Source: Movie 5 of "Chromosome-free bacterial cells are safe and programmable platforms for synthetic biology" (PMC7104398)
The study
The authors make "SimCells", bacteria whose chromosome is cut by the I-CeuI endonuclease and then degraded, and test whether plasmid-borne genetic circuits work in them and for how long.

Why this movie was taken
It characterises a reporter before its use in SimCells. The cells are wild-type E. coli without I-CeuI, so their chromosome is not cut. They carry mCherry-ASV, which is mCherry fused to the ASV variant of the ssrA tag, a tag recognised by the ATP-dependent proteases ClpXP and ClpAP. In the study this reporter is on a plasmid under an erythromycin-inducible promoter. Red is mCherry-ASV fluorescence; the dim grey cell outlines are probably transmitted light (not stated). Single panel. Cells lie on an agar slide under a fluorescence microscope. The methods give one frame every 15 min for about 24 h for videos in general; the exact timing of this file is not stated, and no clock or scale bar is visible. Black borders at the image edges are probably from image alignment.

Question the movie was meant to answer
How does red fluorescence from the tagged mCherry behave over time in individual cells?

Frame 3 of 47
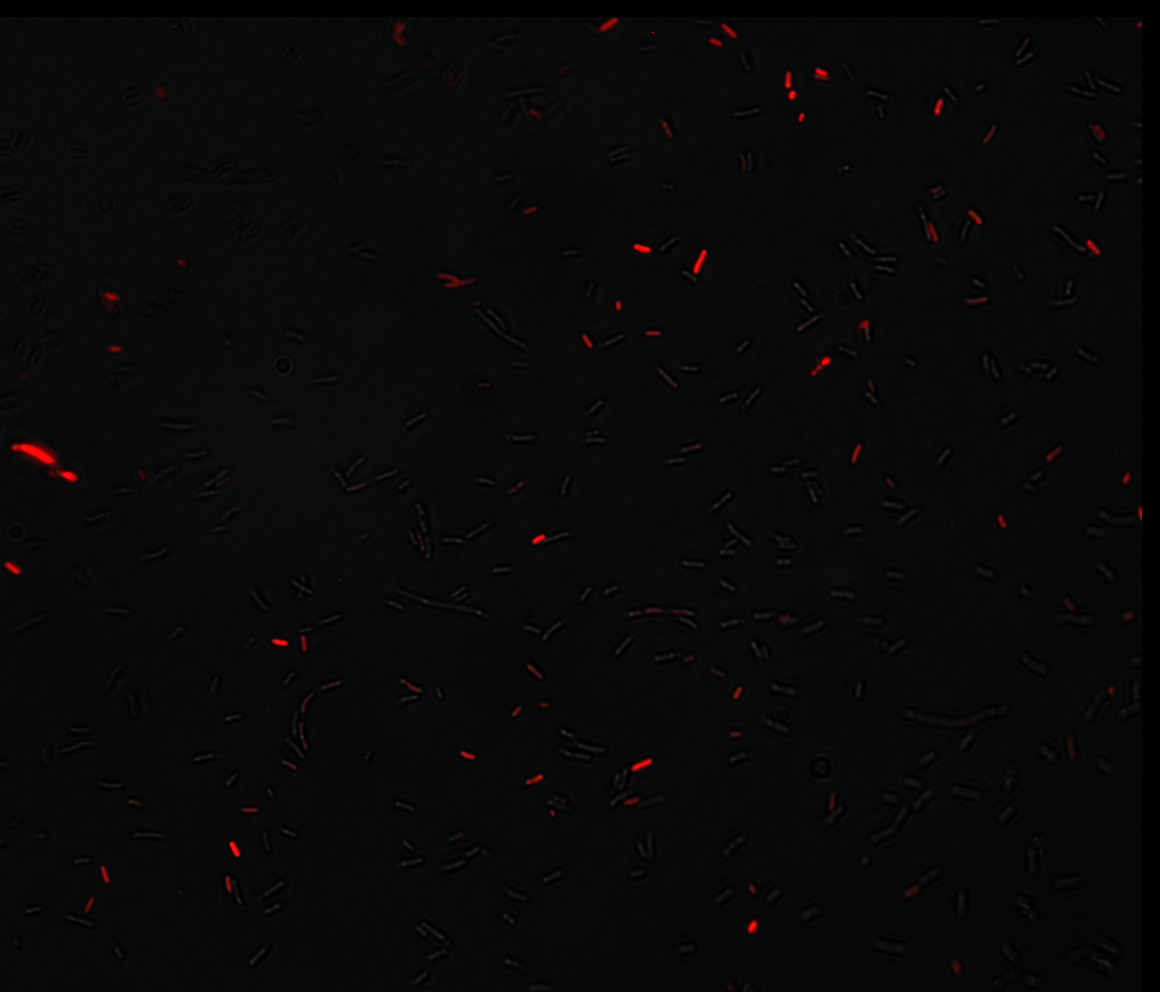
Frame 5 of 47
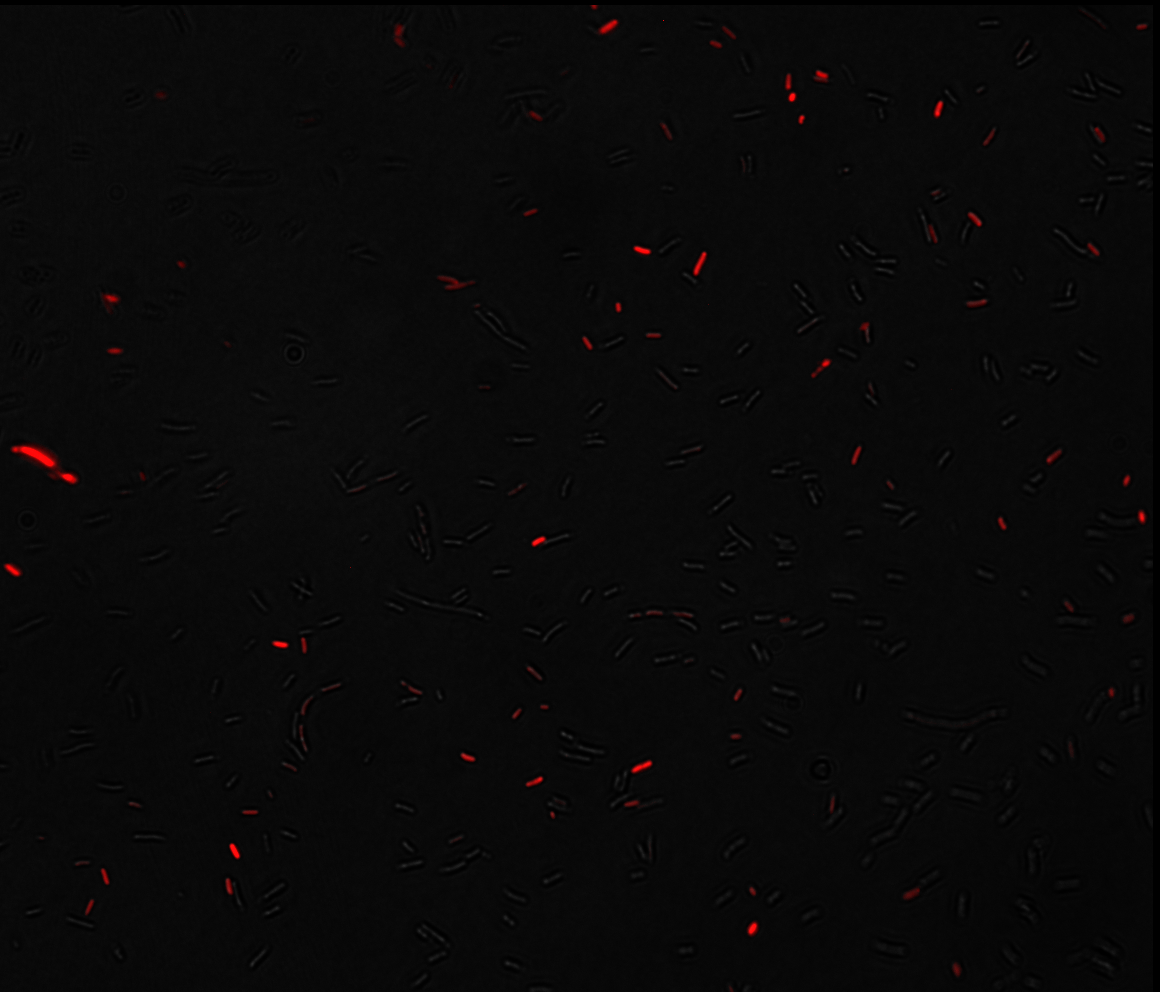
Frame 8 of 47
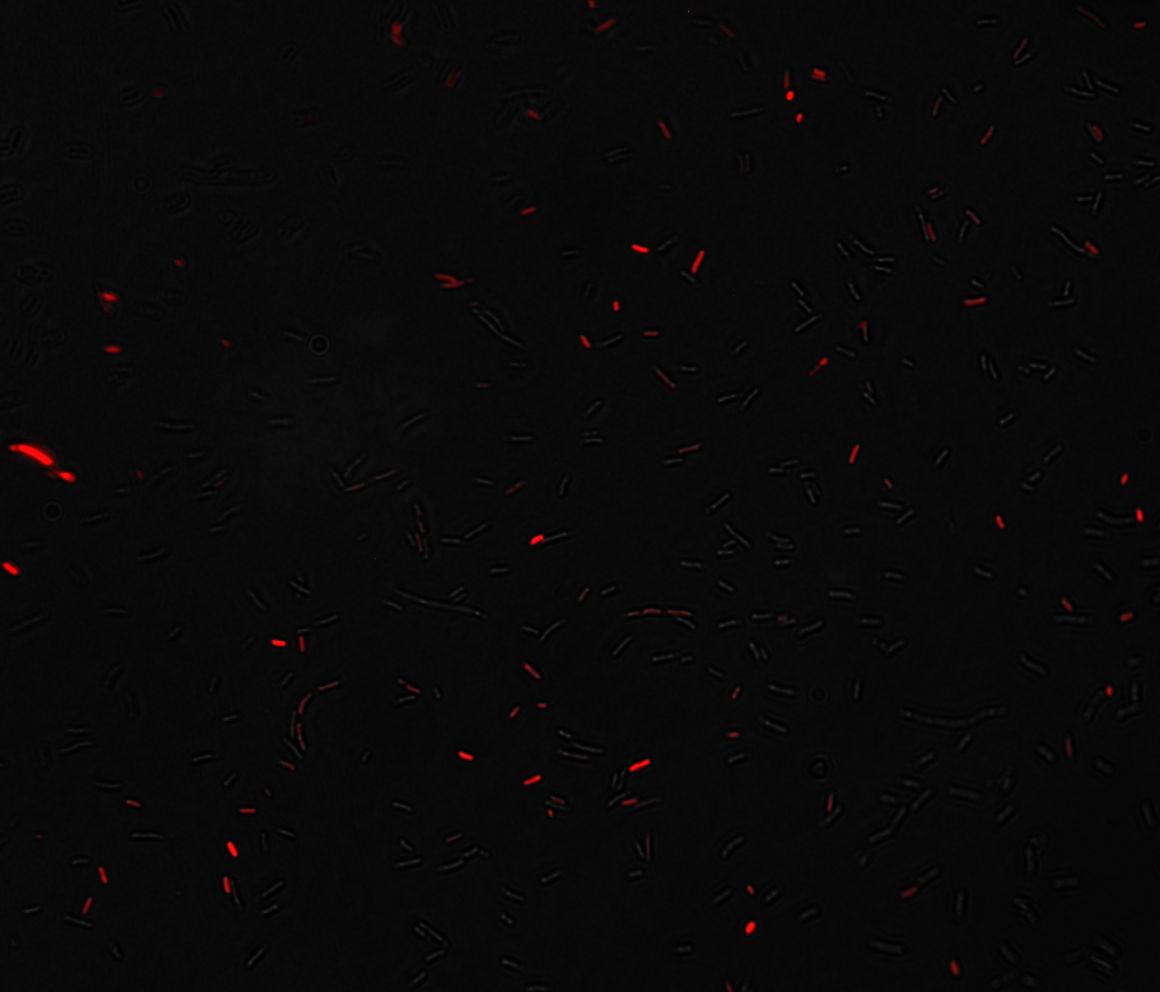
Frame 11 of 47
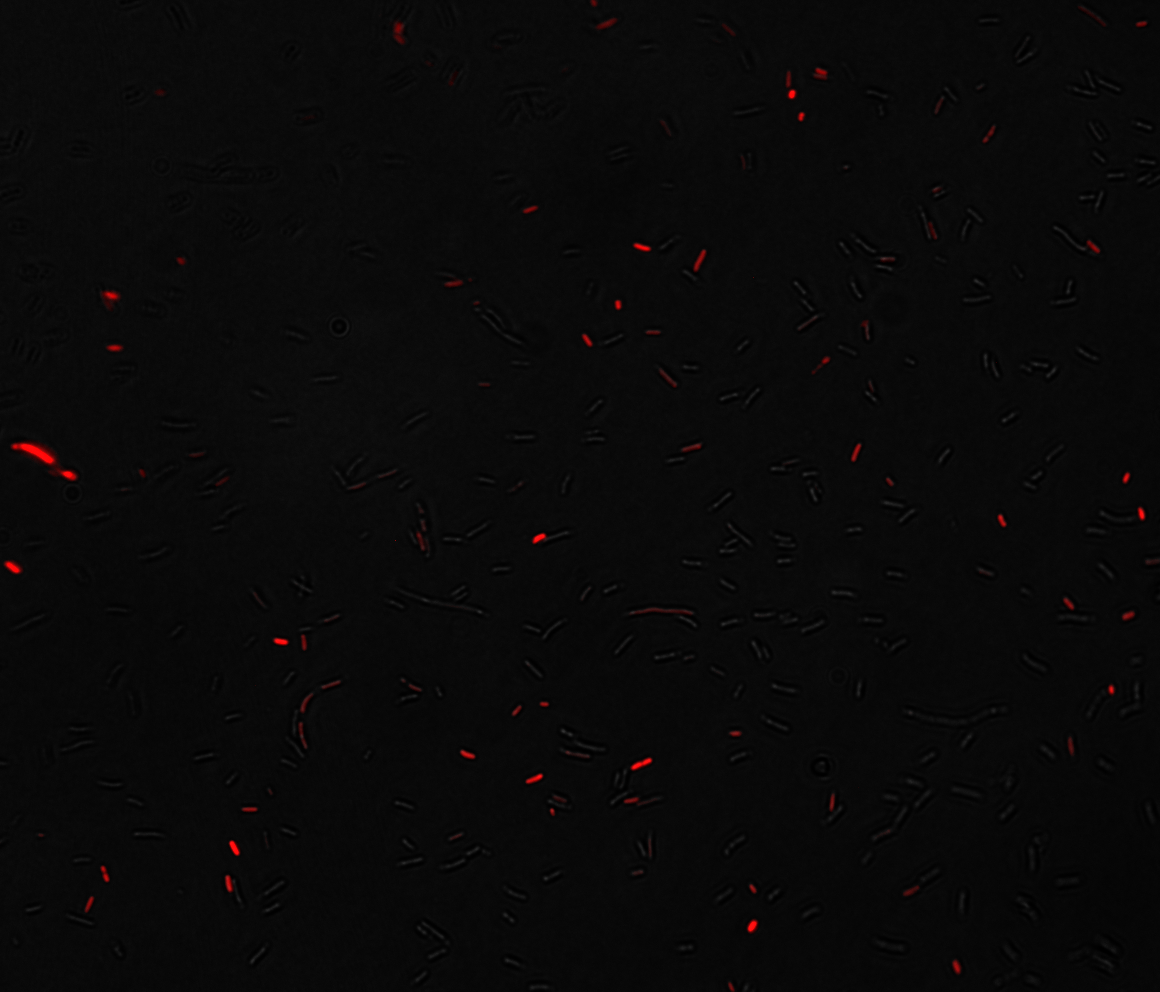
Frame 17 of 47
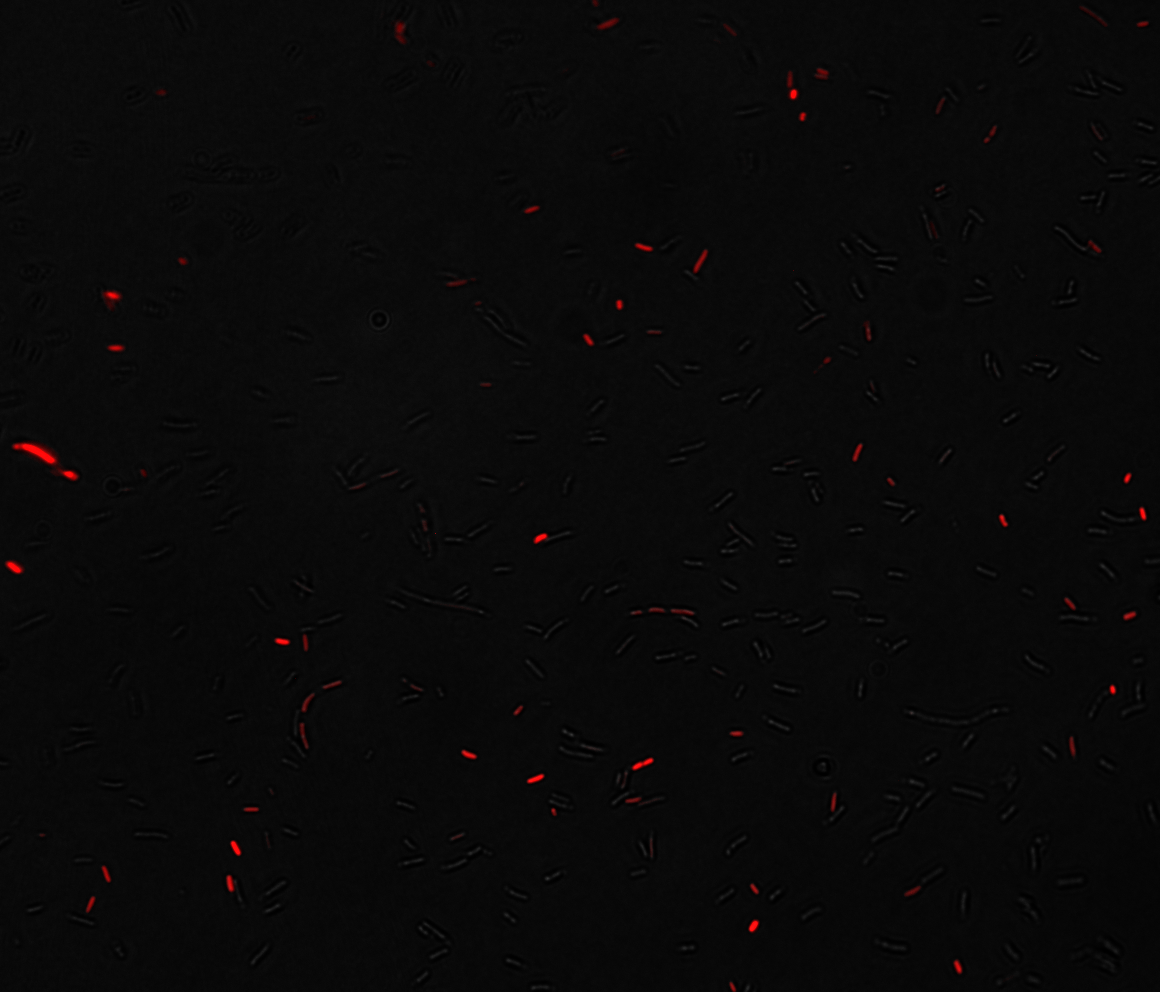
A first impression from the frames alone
Single cells hold mCherry, then empty within one to three frames while the outline remains. Seen: rods hold or gain signal, then drop toward background (for example 2 to 3, 6 to 8, 12 to 13, 19 to 20) while neighbours stay bright, and many outlines become paler. Known: proteolysis of a weak ASV tag, with the stated half-life near 96 min, should give a gradual decay. Inference: the soluble protein leaks out through a failed envelope, so a population average could be mistaken for protein half-life although much of the loss is cell failure. This matters because the movie is meant to characterise the reporter.

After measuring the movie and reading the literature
Single bacteria abruptly lose their red reporter protein
In this one movie 26 of 80 tracked red bacteria lost most of their red protein within 15-45 minutes while rods remained visible, often after brightening, which is too sudden for the stated 96-minute half-life and probably means that the protein escaped from failing cells, though no leak was tested.

Leakage was not tested directly: the file has no membrane dye and no second protein, and a search for released red around collapsing cells found none, on a background clipped to zero. What follows is a solid observation with an inferred cause.

A protein removed only by proteases with a 96-minute half-life should dim by about 10% per 15-minute frame. Instead, 26 of 80 tracked red cells drop below 35% of expectation within three frames and stay low; 10 of 80 drop below 20% in a single frame. The losses are scattered over frames 1-20, while the median lit cell changes by no more than 4% per frame, which excludes lamp, focus and bleaching. Rods remain in all six event cells inspected. The first reader's paling outlines are not tied to collapse: 12 of 25 lie below control, median 1.00.

The best explanation is escape of soluble protein from individual dying cells (0.70). One-frame losses are too fast for the stated proteolysis, and one cell falls to about 17% and stays level. Red material lies outside cells at the start. Against it, most falls take two frames, slower than a simple hole would give, so a burst of proteolysis remains possible (0.20). Shocked E. coli are known to lose GFP while keeping their shape (PMC3869158).

Does this distort the reporter's half-life? Possibly. Fig. S6, the only figure of this experiment, matches this movie's 47 frames and two acquisition steps and never reaches 50%. Collapses supply about half of gross loss among initially lit objects, and 31 of 54 non-collapsing cells are brighter at frame 27 than at the start. But 10 of 39 initially lit non-collapsing cells do lose over half gradually, and the ten brightest cells, with one collapse, reproduce the S6 shape. Which cells the authors averaged is unknown.

One feature was not listed: red doubles before 14 of 28 collapsing objects. Collapse follows 38 of 99 fast-rise cell-frames against 27 of 526 others (bootstrap 95% of difference 0.19-0.49), though fixed-frame tests are mixed (p=0.006-0.19). Failing energy could stop the ATP-dependent proteases first; induction, maturation and selection are not excluded.

The finding rests on one movie: 0 of 6 objects collapsed in the only other mCherry movie, a weak negative in another strain. Text, Figs 2, 4, S4, S6, S8 and S9 do not report it. It is a new case of a known kind.

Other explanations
1) Burst of ClpXP/ClpAP proteolysis, 0.20. For: tagged reporter; two-frame falls fit a ~10-15 min half-life with clipped background. Against: one-frame losses from near peak need a few minutes; level residue in (88,905).
2) Catastrophic lysis as sole cause, 0.05. Against: rods remain in the six inspected.
3) Bleaching, focus, drift, lamp, 0.03. Against: other lit cells unchanged in the same frames.
4) Display clipping, 0.02. It exaggerates emptiness and fold-rise but cannot make near-saturated cells vanish in a frame.
Separate claim, 'the average is mistaken for protein half-life': possible, not shown. For: collapses are 47-53% of gross loss among the 59 objects lit at frame 1; 54 non-collapsing cells: 31 are above their starting level at frame 27, and non-collapsing objects sum to 1.01 of start. Against: 10 of 39 initially lit non-collapsing cells do lose over half gradually by frame 27, as decay or bleaching would; the 10 brightest cells, with one collapse, match the S6 shape (r=0.99). The authors' cells are unknown; synthesis can mask decay; 28 of 86 objects saturate.

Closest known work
Nearest: PMC3869158 (opened). E. coli lacking mechanosensitive channels, after hypo-osmotic shock, lose cytoplasmic GFP within seconds while staying phase dark; 5 of 14 show rapid partial loss then slow decay. Same: soluble fluorescent protein lost with cell shape kept. Differs: acute shock, mutants, seconds, untagged protein, no brightening reported in the passages read.
PMC6737244 (opened): cathelicidin permeabilises single V. cholerae; dye enters and contrast falls. Differs: peptide, species, contrast loss.
PMC5738893 (opened): ampicillin lysis/VBNC in single E. coli; passages read do not discuss reporter loss as a half-life confound.
Abstracts only: PMC9097571, PMC8512704 (ssrA-tag proteolysis); PMC13639054 (starved E. coli nearly all alive >30 h, a check, which speaks against starvation alone).
Left as new: the same kind of loss in an unshocked control used to characterise a degradation-tagged reporter, and brightening before it.

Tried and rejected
Event-linked paling of outlines: none (12 of 25 below control). Halo at collapse: none, uninformative. 'Fig. S6 is produced by collapses': not established; top-10 bright cells with one collapse match it. 'Non-collapsing cells do not decay': dropped, since 10 of 39 initially lit ones lose over half by frame 27. Rise as a per-cell predictor: mixed. First count of 28/86 reduced to 26/80 after merging. First segmentation with a one-frame 50% rule: 24 drops in 23 of 81 objects. Shared changes at frames 28 and 40 set aside as acquisition steps.

